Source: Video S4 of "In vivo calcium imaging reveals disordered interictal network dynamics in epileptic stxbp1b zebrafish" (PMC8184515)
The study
The authors use fast confocal calcium imaging, with field potential recordings, to compare brain activity between seizures (the interictal period) in larvae with a genetic form of epilepsy and in their wild-type siblings.

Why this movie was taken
It is an example of activity in the optic tectum at single-cell resolution. The larva (5-7 days old, paralysed, embedded in agarose dorsal side up, no drug to induce seizures) expresses the calcium sensor GCaMP6f under the neurod1 promoter, with mosaic labelling of single neurons; it is shown in grey, brighter when calcium rises. One panel, a single plane, spinning disk confocal, 20x objective. Images were acquired at 20 frames per second in 5 min epochs; the movie plays at 40x speed. The real interval between the frames of this file is not stated. No clock or scale bar.

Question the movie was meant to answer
Which tectal neurons and neuropil regions change in calcium, when, and are any active together?

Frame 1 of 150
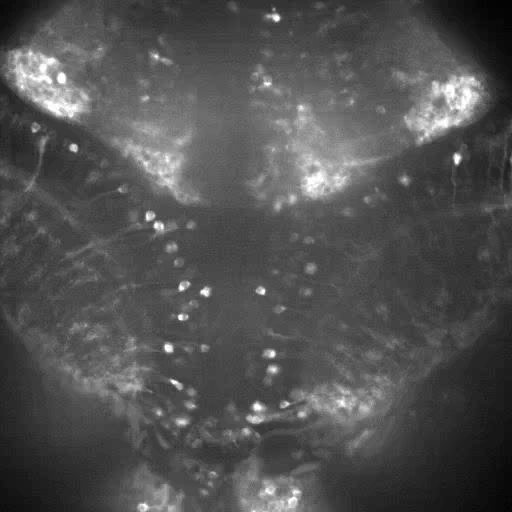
This is the dorsal midbrain of a zebrafish larva, where the paired optic tectum turns retinal input into orienting behaviour. In the larval tectum, most neuron cell bodies lie in the periventricular layer along the midline and the caudal rim. They send processes into the neuropil, where they meet retinal axons and each other. Both parts are visible here: mosaically labelled somata flank the midline, and fine neurites run outward into the lateral neuropil on each side. At the caudal rim, one soma sends a single thin process forward into the tectum. I read the narrow end as rostral. The densely labelled medial and lateral clusters beyond the tectum are then probably cerebellar granule cells, which express neurod1 strongly, and the fibre band joining them on one side is perhaps granule cell axons. The paired clusters at the rostral end are probably forebrain.

Stxbp1 (Munc18-1) supports synaptic vesicle fusion, so its loss could disturb the balance of excitation and inhibition. The recording asks how spontaneous activity is organised between seizures; the genotype cannot be read from the image.

Some somata are bright, others dim, and the neuropil is uneven. One frame cannot separate raised calcium from high GCaMP6f expression or focus, so this is only a baseline, with no coordinated event yet identifiable.

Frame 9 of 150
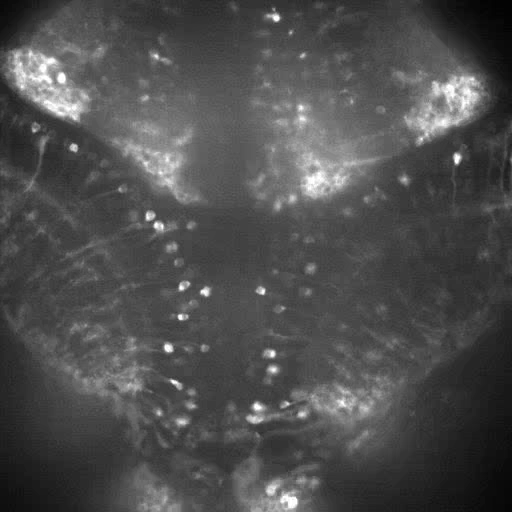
The tectal network stays quiet at the scale of the whole tectum. Most periventricular somata on both sides keep nearly the same signal, and the neuropil shows only slight fading, so no shared calcium wave is evident. Sparse firing could still be missed, because a few spikes may raise GCaMP6f signal only briefly.

The lateral cerebellar clusters are not quiet. Near the middle of the interval, and again about two frames later, GCaMP6f signal rises by roughly 5% on both sides at once and returns within one or two frames. Granule cells on the two sides probably fire together, driven by a shared mossy fibre input, and the tectum does not follow.

Near the hindbrain midline, single cells change independently: one dims almost at once, as expected when calcium is cleared after firing, and a small spot beside a steady neighbour brightens a little later. Somata in the probable forebrain clusters also change, but there and at the adjoining tectal edge the outlines of structures change too, so a small focus shift probably explains much of this and cannot be excluded for the hindbrain cells.

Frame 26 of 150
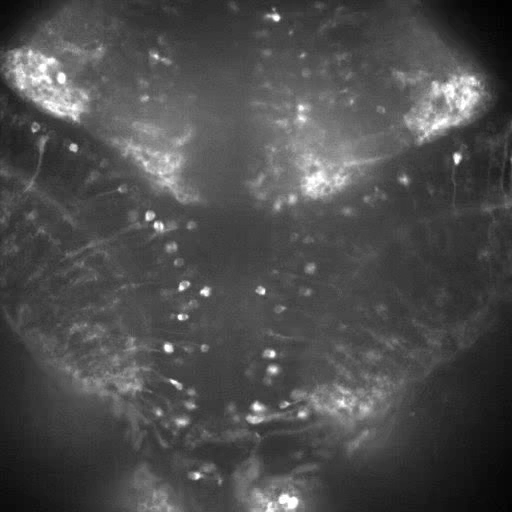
The tectal network remains quiet: the periventricular somata on both sides hold almost the same GCaMP6f signal, and no part of the neuropil shows a lasting rise. The labelled tectal cells therefore give no sign of firing together.

The lateral cerebellar granule cells do fire as a group. Both clusters brighten together early in the interval, by about 5%, and again about two thirds of the way through, by roughly 7–10% for two frames, while the medial clusters and rim somata barely change. The match between the two sides in the same frames points to shared mossy fibre input, and the return within one or two frames fits calcium clearance after a short burst.

In the probable forebrain, a soma in the gap between the paired clusters becomes bright and stays so, while somata within one cluster dim or brighten. If frames are about 2 s apart, a brief GCaMP6f transient would fade within a frame or two, so a lasting signal would need sustained firing. Nearby fibres and faint hindbrain somata also change outline, so slow tissue movement through the focal plane is at least as likely. The same reasoning weakens my earlier reading of the persistently brighter hindbrain spot as activity.

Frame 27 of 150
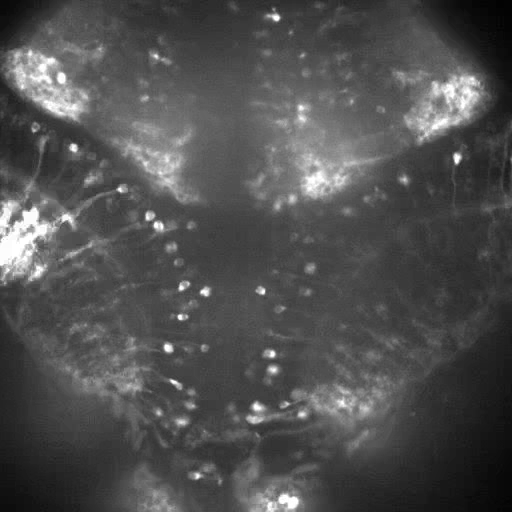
A compact part of one tectal hemisphere fires together, the first clear coordinated event in the tectum. GCaMP6f signal jumps within one frame interval across the caudolateral neuropil on one side, to about three times its resting level at the core, reporting a large calcium rise in many closely packed neurites. At the caudal rim, a dim soma brightens along with its process, which can now be followed into the active patch; a few faint neighbours and a parallel neurite brighten too. Nearby somata keep their outlines, so a focus shift does not explain this.

Most periventricular somata, the opposite tectum and the cerebellar clusters stay unchanged, so the event is local rather than brain-wide. Probably a group of neurons is recruited by recurrent excitation or shared input, with inhibition perhaps limiting its spread. Neuropil and somata brighten in the same frame, so their order is unresolved. Wild-type larvae also show spontaneous tectal assemblies, so this event alone does not indicate the mutant.

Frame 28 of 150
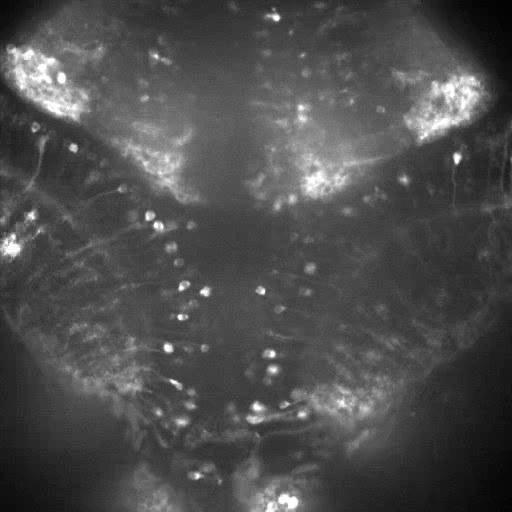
The local tectal assembly switches off almost as abruptly as it fired. Within one frame interval, GCaMP6f signal collapses across most of the caudolateral neuropil patch, so calcium falls together in many neurites. The caudal-rim soma and its process dim too, along with the parallel neurite and the faint neighbouring cells. The soma keeps its place and outline, which again favours a calcium change over a focus shift.

If frames are about 2 s apart, this fits one short synchronous burst, followed by calcium extrusion and buffering once firing stopped. Inhibition or synaptic depression probably ended it, but the movie cannot show which.

A small lateral focus and a weaker one beside it stay bright. These neurites may have reached higher calcium or may still be firing. The rest of the tectum and the opposite side show no new rise, so the burst did not visibly spread within the tectum. Both lateral cerebellar clusters rise by about 4% in this frame, but they made similar rises before the burst, so this timing alone does not link the two.

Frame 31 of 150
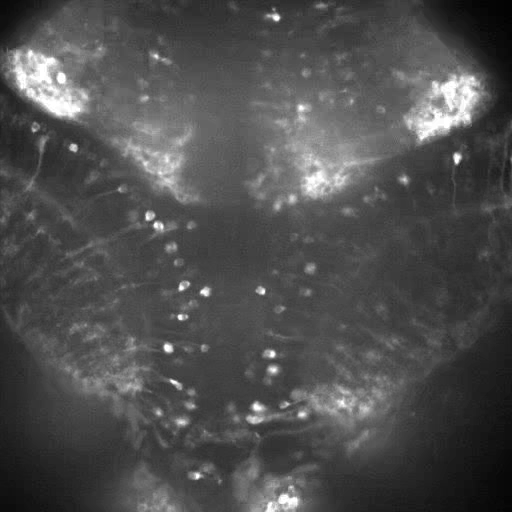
The last active neurites of the tectal assembly now return to rest. The lateral neuropil focus that outlasted the burst loses most of its GCaMP6f signal in the first frame interval, then fades into the surrounding neuropil over the next two, and the weaker spot beside it follows. This fast, then slower fall fits calcium being pumped out and buffered after firing stopped, rather than sustained activity. If frames are about 2 s apart, the tail is long for GCaMP6f after a few spikes, so these terminals or dendrites probably began with a larger calcium load or kept firing briefly. The caudal-rim soma and its process stay dim, and no neighbouring neuropil or opposite tectum lights up, so the focus did not seed a second burst.

Meanwhile both lateral cerebellar clusters build up together. Already slightly raised, they climb to about 10% and 15% above baseline by the end, the largest shared rise so far. Many granule cells on both sides are probably firing under common mossy fibre drive, and a spot near the hindbrain midline brightens with them. The tectal somata hold steady, so a brightness change does not explain it. One very bright probable forebrain soma dims, with a focus shift still possible.

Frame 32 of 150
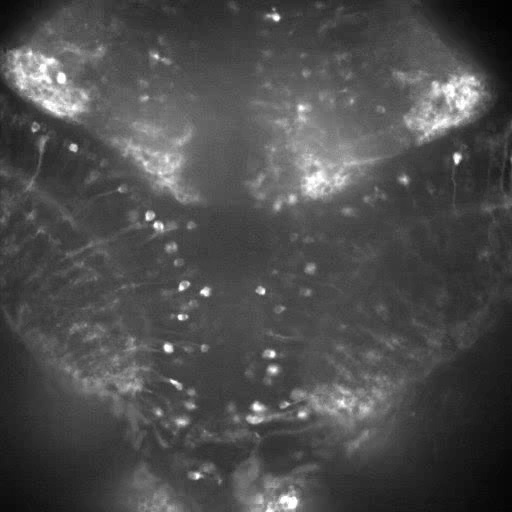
The lateral cerebellar clusters on both sides lose calcium together, ending the strong bilateral rise just described. GCaMP6f signal falls by about a tenth across most of each cluster within one frame interval, somewhat more on the side with the visible fibre band, and the hindbrain spot that rose with them falls too. The medial clusters, that band and the nearby rim soma with its thin process hold nearly steady, so neither dimmer illumination nor a general focus shift explains the drop.

Mossy fibre input reaching both sides probably drove a short burst, after which calcium was extruded and buffered. In other larval zebrafish recordings, granule cells respond to sensory and motor-related signals, but the source here is unknown.

The tectum stays at rest: the recently active neuropil and the caudal-rim soma do not brighten again. This cerebellar rise followed the tectal burst, but similar bilateral rises came before it, so a tectal burst is not needed to trigger them.

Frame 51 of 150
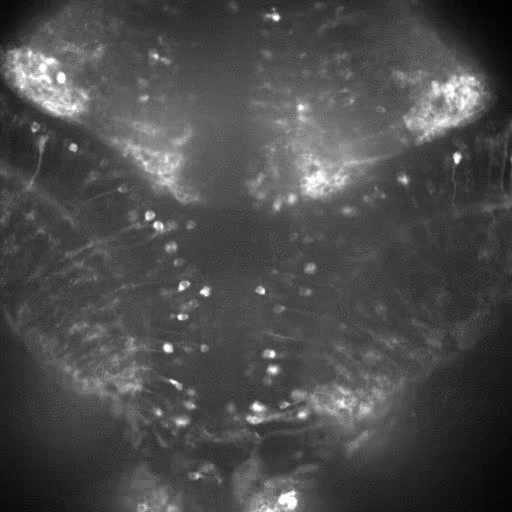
The hemisphere that burst stays at rest: its caudolateral neuropil patch and the caudal-rim soma with its process show no second rise. Near the end of the interval the opposite hemisphere is active instead. GCaMP6f signal rises by about 40% for one frame as a blurred glow along the lateral neuropil, on the side with the visible fibre band. No neurites are resolved in it, so the firing neuropil probably lies beyond the imaged plane or field. Periventricular somata hold steady. If frames are about 2 s apart, roughly 40 s separate the two events.

Both lateral cerebellar clusters fire together twice more in the first half, each rise lasting one frame and reaching roughly 6–11%. No tectal event accompanies either, which fits a drive of their own. Later, a single small spot at the medial end of one cluster brightens over several frames while its neighbours stay steady, probably one granule cell firing alone.

The bright soma between the probable forebrain clusters dims and one in a neighbouring cluster brightens, while faint hindbrain cells and a fine midline neurite change outline; slow focal drift remains as likely as changing calcium.

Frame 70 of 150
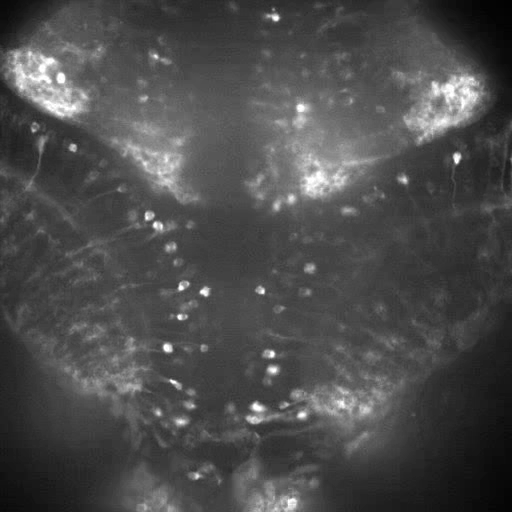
The tectum fires locally on both sides, at different moments. Early on, a small lateral neuropil patch on the side with the visible fibre band brightens by about 30% for one frame. A third of the way through, the outer neuropil margin of the other hemisphere glows for one frame, by about 40% and without resolved neurites, just rostral to the patch of the first burst; a spot inside that older patch flickers soon after. No periventricular soma joins in, so the sources are probably out of plane, dim or incoming axons.

About two thirds of the way through, the lateral cerebellar granule cells rise together again, by about 6–10% on both sides, and stay up for three or four frames, longer than most earlier events. The medial clusters and rim soma change far less, which argues against a general brightness change. Shared mossy fibre input, prolonged or repeated, would explain it.

In the hindbrain, a soma and its close neighbour dim and brighten again, ending brighter, perhaps through intermittent firing. A caudal-rim process becomes easier to follow without clear brightening of its soma, and the very bright probable forebrain somata shrink from view late as others appear; slow focal drift explains these better than calcium.

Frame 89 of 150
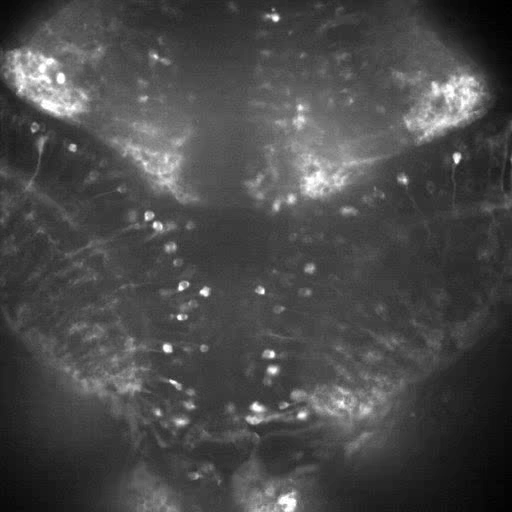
A rostral part of the tectum fires briefly. Early in the interval, GCaMP6f signal jumps in a compact patch of rostromedial neuropil on the side with the visible fibre band, next to a group of bright periventricular somata. It falls to about half on the next frame and is near baseline two or three frames later, so calcium clears quickly, with a short tail. This patch is distinct from the lateral ones that fired earlier on both sides, so the tectum is generating separate, local bursts rather than repeating one. The adjoining somata change far less than the patch, so the rise probably lies in neurites of cells outside this plane or in incoming axons. The opposite neuropil shows no matching rise, so the burst stays local, perhaps confined by inhibition.

The hindbrain soma that had brightened dims at once, recovers partly, then dims again, while its close neighbour brightens for a while; this supports intermittent firing. Both lateral cerebellar clusters show no shared rise.

Very bright forebrain somata reappear, while faint rim cells and fine processes sharpen or blur, so focal drift probably continues.

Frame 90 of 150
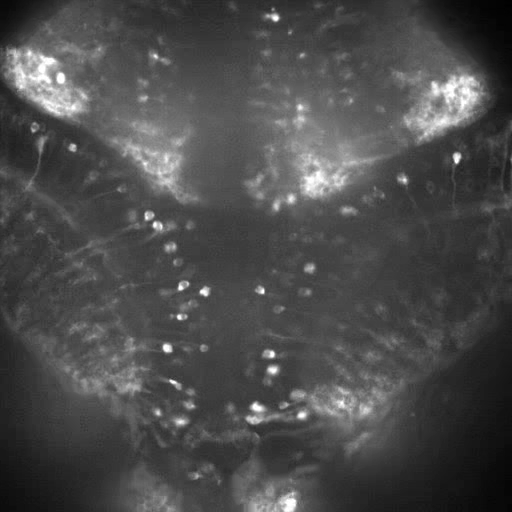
The tectum rests after its rostromedial burst: periventricular somata hold steady on both sides and neither neuropil gains a bright patch.

In the cerebellum, only a few granule cells seem to change. A small group at the lateral end of one lateral cluster brightens within this frame interval, while cells further along the same cluster dim slightly and the cluster as a whole rises by only about 1%, less than the general brightening of the field. The opposite cluster shows no group rise either. Unlike the earlier bilateral events, this is at most sparse firing by a handful of cells, and a single step could be flicker.

In the hindbrain on the other side, two or three small spots near the midline appear or sharpen, possibly sparse cells starting to fire.

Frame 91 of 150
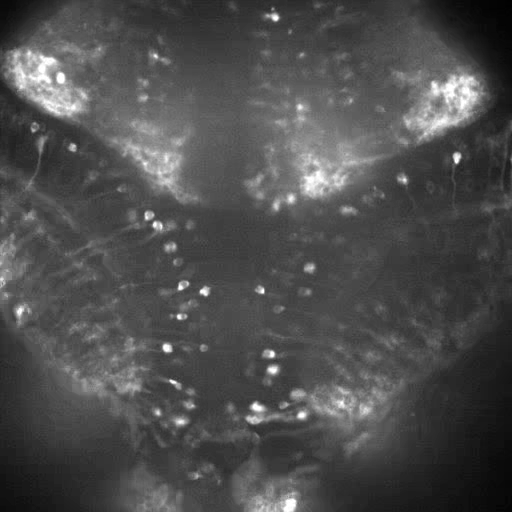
A strong local burst begins in the tectum. Within one frame interval, GCaMP6f signal roughly doubles along the outer neuropil margin of one hemisphere, the one that burst first. The rise is brightest in a marginal patch and in a compact focus at its rostral end; the neuropil between them also rises by more than half, so this is one continuous active area with two peaks. It covers the margin that glowed once before and overlaps part of the first patch, so the tectum can reuse the same neuropil in different combinations, perhaps through partly shared cells or inputs. Nearby fibres keep their positions, so activity explains this better than focal drift. The focus is larger than most labelled somata, so it is probably a tuft of neurites or an axon terminal arbor, though a cell cannot be excluded.

The periventricular somata of that hemisphere hold steady, so the active neurites probably belong to dim or out-of-plane cells, or to incoming axons sharing an input. The opposite tectum and the cerebellar clusters show no matching rise, so the burst is again local.

In the hindbrain, the small spots that had just appeared near the midline dim, consistent with brief, sparse firing.

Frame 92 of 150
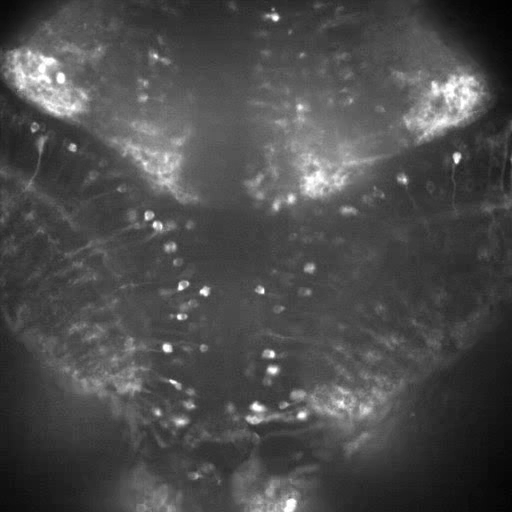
This tectal burst ends as abruptly as it began, and its whole area switches off together. Within one frame interval, GCaMP6f signal returns to baseline in the patch along the outer neuropil margin and in the compact focus at its rostral end, where only a faint outline of neurites remains. A fibre band beside the patch dims as well. Since the whole area rose and fell in the same sampled steps, it was probably driven by one shared input or belongs to one assembly, though activity passing quickly across it would look the same.

If frames are about 2 s apart, this fits brief firing followed by calcium extrusion and buffering. Unlike the first burst, no bright neurites outlast it, so the calcium load was probably smaller or firing stopped more uniformly.

Periventricular somata keep their signal and outlines, which argues against a focus shift. The opposite tectum and the cerebellar clusters show no following rise, so the burst did not visibly spread.

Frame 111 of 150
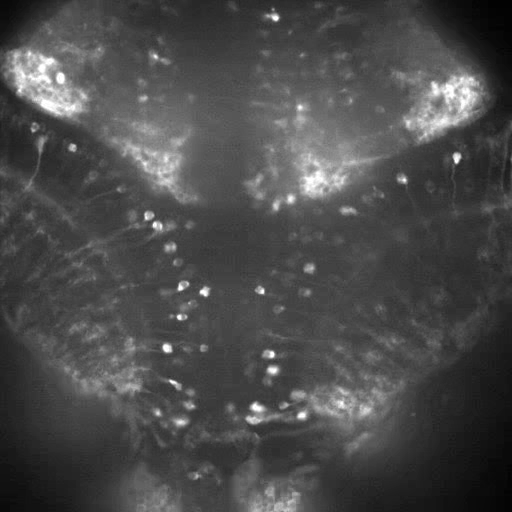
The tectum returns to rest after its marginal burst. The outer neuropil margin stays dim in every frame of the interval, no other neuropil patch brightens, and periventricular somata on both sides hold nearly steady GCaMP6f signal. If frames are about 2 s apart, this quiet lasts close to 40 s. So far the local bursts have come at unequal intervals, on both sides, in patches that are mostly different and sometimes overlap, which suggests irregular recruitment of several groups rather than a regular rhythm from one source. The cerebellar clusters show no shared rise either, so both circuits are quiet at once.

In the hindbrain, the more rostral of two neighbouring somata brightens and dims repeatedly, while the caudal one holds steady. This probably reflects independent firing in one cell, though slight focal drift could contribute.

The very bright forebrain soma disappears from view as the texture around it changes, so drift through the focal plane remains as likely as falling calcium.

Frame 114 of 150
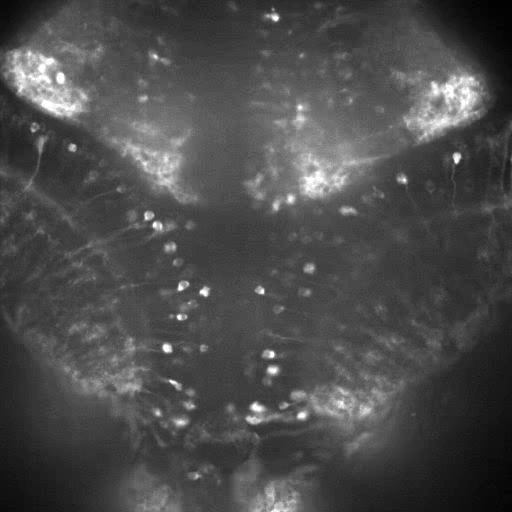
The tectum stays at rest, with no new burst over these three frame steps. Periventricular somata on both sides hold their GCaMP6f signal, and none of the neuropil patches that fired earlier brightens again. The frames are consecutive here, so a burst bright enough to see and lasting a full frame would not have been missed. The quiet probably reflects too little shared input or recurrent excitation to recruit a group, though weak firing in a few cells could go undetected.

The lateral and medial cerebellar clusters, the granule cell fibre band beside them and the rim somata with thin processes change no more than flicker, so there is no new shared granule-cell event. Of the two neighbouring hindbrain somata, the caudal one is steady and the brighter throughout, while the rostral one gains about 10–15%, perhaps firing again as it did before.

Texture in the probable forebrain softens a little while somata elsewhere keep their outlines, perhaps from slight local focal drift.

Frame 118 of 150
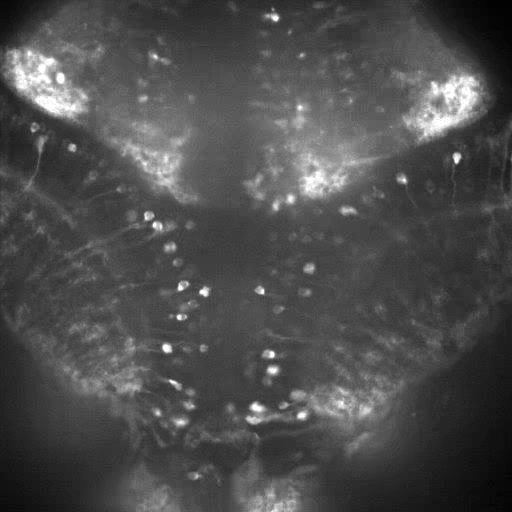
A small group of neurites in the lateral neuropil of one tectal hemisphere fires together, ending the quiet with another local burst, on the side with the visible fibre band. GCaMP6f signal is at baseline for the first two frame steps, jumps by about half in a compact, lobed patch on the third, and has almost gone on the fourth. A faint outline stays where the patch was, probably residual calcium. Surrounding somata and fibres keep their positions, so focal drift does not explain it. The patch is wider than a labelled soma and has no clear cell outline, so it is probably a dendritic tuft or axon arbor, or several packed together. The periventricular somata hold steady, so the source cells are again probably dim, out of plane or presynaptic. The opposite tectum does not join in.

The lateral cerebellar clusters also wake up. On the first step both rise together, by about 5–9%, and on the last step they rise again, by about 4–6%, each time beside near-baseline frames. The tectal burst falls between these two events, when the clusters are quiet, so one shared trigger in the same frame is unlikely, though a slower common change in arousal cannot be excluded.

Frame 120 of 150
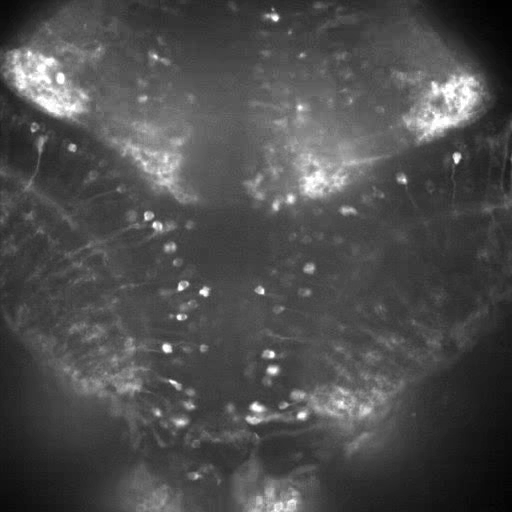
The lateral cerebellar granule cells fire together once more, while the tectum rests. Both clusters are back at baseline on the first step and rise again on the second, by about 4–5% on each side, with a diffuse glow around them that follows the same sequence. This is their third short bilateral event within about six frames, so they are now firing in a series rather than singly. Mossy fibre input arriving in repeated volleys would explain it, and the glow is probably scattered light from granule cells and axons outside this plane.

Periventricular somata on both sides and the tectal rim cells with thin processes hold their GCaMP6f signal, and no neuropil patch brightens, so the last tectal burst neither spread nor restarted over these consecutive frames.

In one probable forebrain cluster, several somata become bright in the first step and stay bright. They could be firing together, but a faint cell also appears at the adjoining tectal edge by the end, and somata here have come and gone repeatedly, so local focal drift remains at least as likely.

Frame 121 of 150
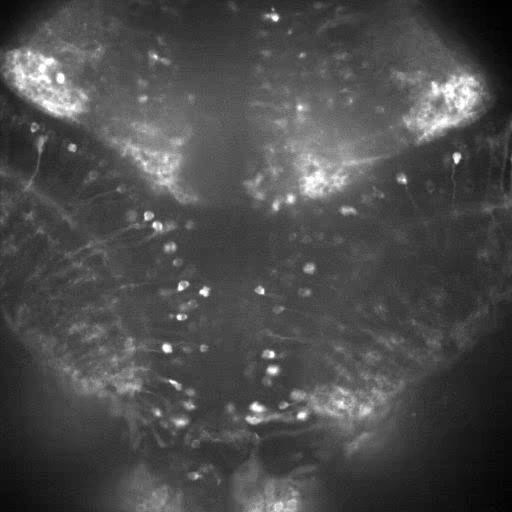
The cerebellum returns to baseline, ending the latest shared granule-cell event. GCaMP6f signal falls by about 5% in both lateral clusters within one frame interval, and the diffuse glow between the medial and lateral clusters weakens with them on both sides of the midline. Rim somata just beyond the cluster edge, including the one with a thin process, keep their signal and outlines, which argues against dimmer illumination or a focus shift. The granule cells probably fired briefly and then cleared their calcium, as after the previous events, and the equal fall on the two sides again points to a shared input.

In the probable forebrain cluster, several of the somata that had just become bright fade, and two adjoining ones stay visible. Brief shared firing is possible, though local drift still cannot be excluded.

The tectum stays at rest: periventricular somata and neuropil on both sides hold steady, so the cerebellar event has no visible tectal counterpart.

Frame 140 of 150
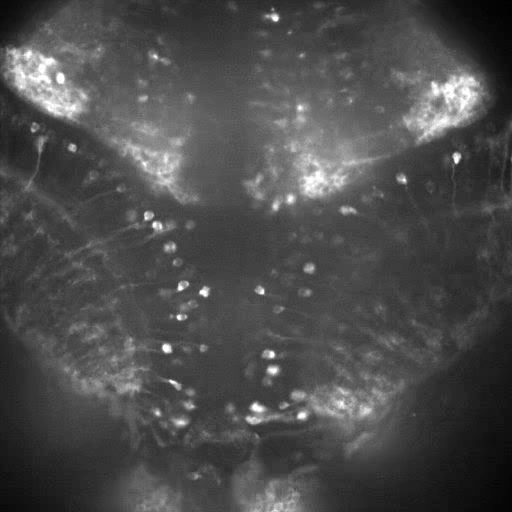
The tectum is nearly at rest. Periventricular somata and rim cells on both sides hold their GCaMP6f signal and outlines. Early in the interval, the rostral neuropil on the side with the visible fibre band brightens by about 6% for one or two frames, near the rostromedial patch that burst before. This is faint and diffuse, so it is probably weak firing in a few neurites or activity out of plane. Recruitment of local groups therefore still looks irregular, with long silent stretches.

In the cerebellum, the bilateral group events have stopped. Instead, a few granule cells at the lateral end of one cluster, opposite the visible fibre band, brighten by about a tenth early and again twice near the end, while the other side barely follows. This is more like sparse local firing than shared drive.

In the hindbrain, one spot near the midline ends dimmer and a faint one beside a steady soma ends clearer, perhaps sparse independent firing. The bright forebrain somata fade as the surrounding texture softens, and a rim-cell process becomes easier to follow without its soma brightening; slow focal drift explains both better than calcium.

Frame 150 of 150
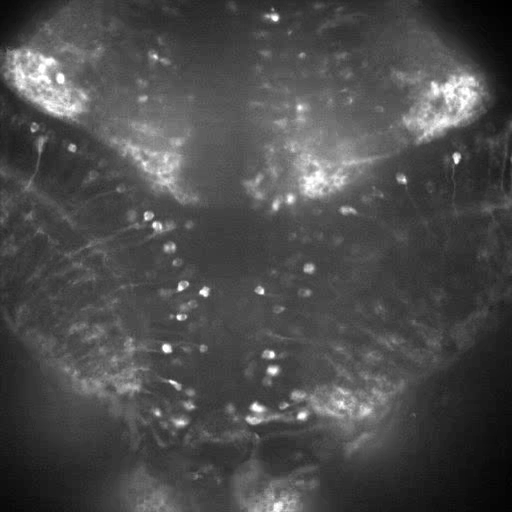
The recording ends with the tectum at rest: periventricular somata, rim cells and the neuropil patches that fired earlier show no GCaMP6f rise in any frame. In the cerebellum, a few small cells fire together on the first frame. One at the medial edge of the lateral cluster on the fibre band side nearly doubles its signal, and several matching spots between the medial and lateral clusters on both sides rise by about 20–30%, then fade on the next frame. The large lateral clusters do not join, so this is probably a different set of granule cells or axons sharing a bilateral input.

In the hindbrain, opposite the visible fibre band, a faint midline spot persists and then fades while a neighbouring soma holds steady; falling calcium in one cell is possible, but so is slow focal drift, which also probably explains the very bright forebrain soma coming back into view.

Over the whole movie, tectal activity comes as seven brief, local, one-sided neuropil bursts at irregular intervals, on both hemispheres and mostly without visible somatic partners, plus a faint eighth. Small groups were probably recruited by shared input or recurrent excitation, with inhibition perhaps confining them. The lateral cerebellum, by contrast, fired on both sides together. None of this identifies the genotype.

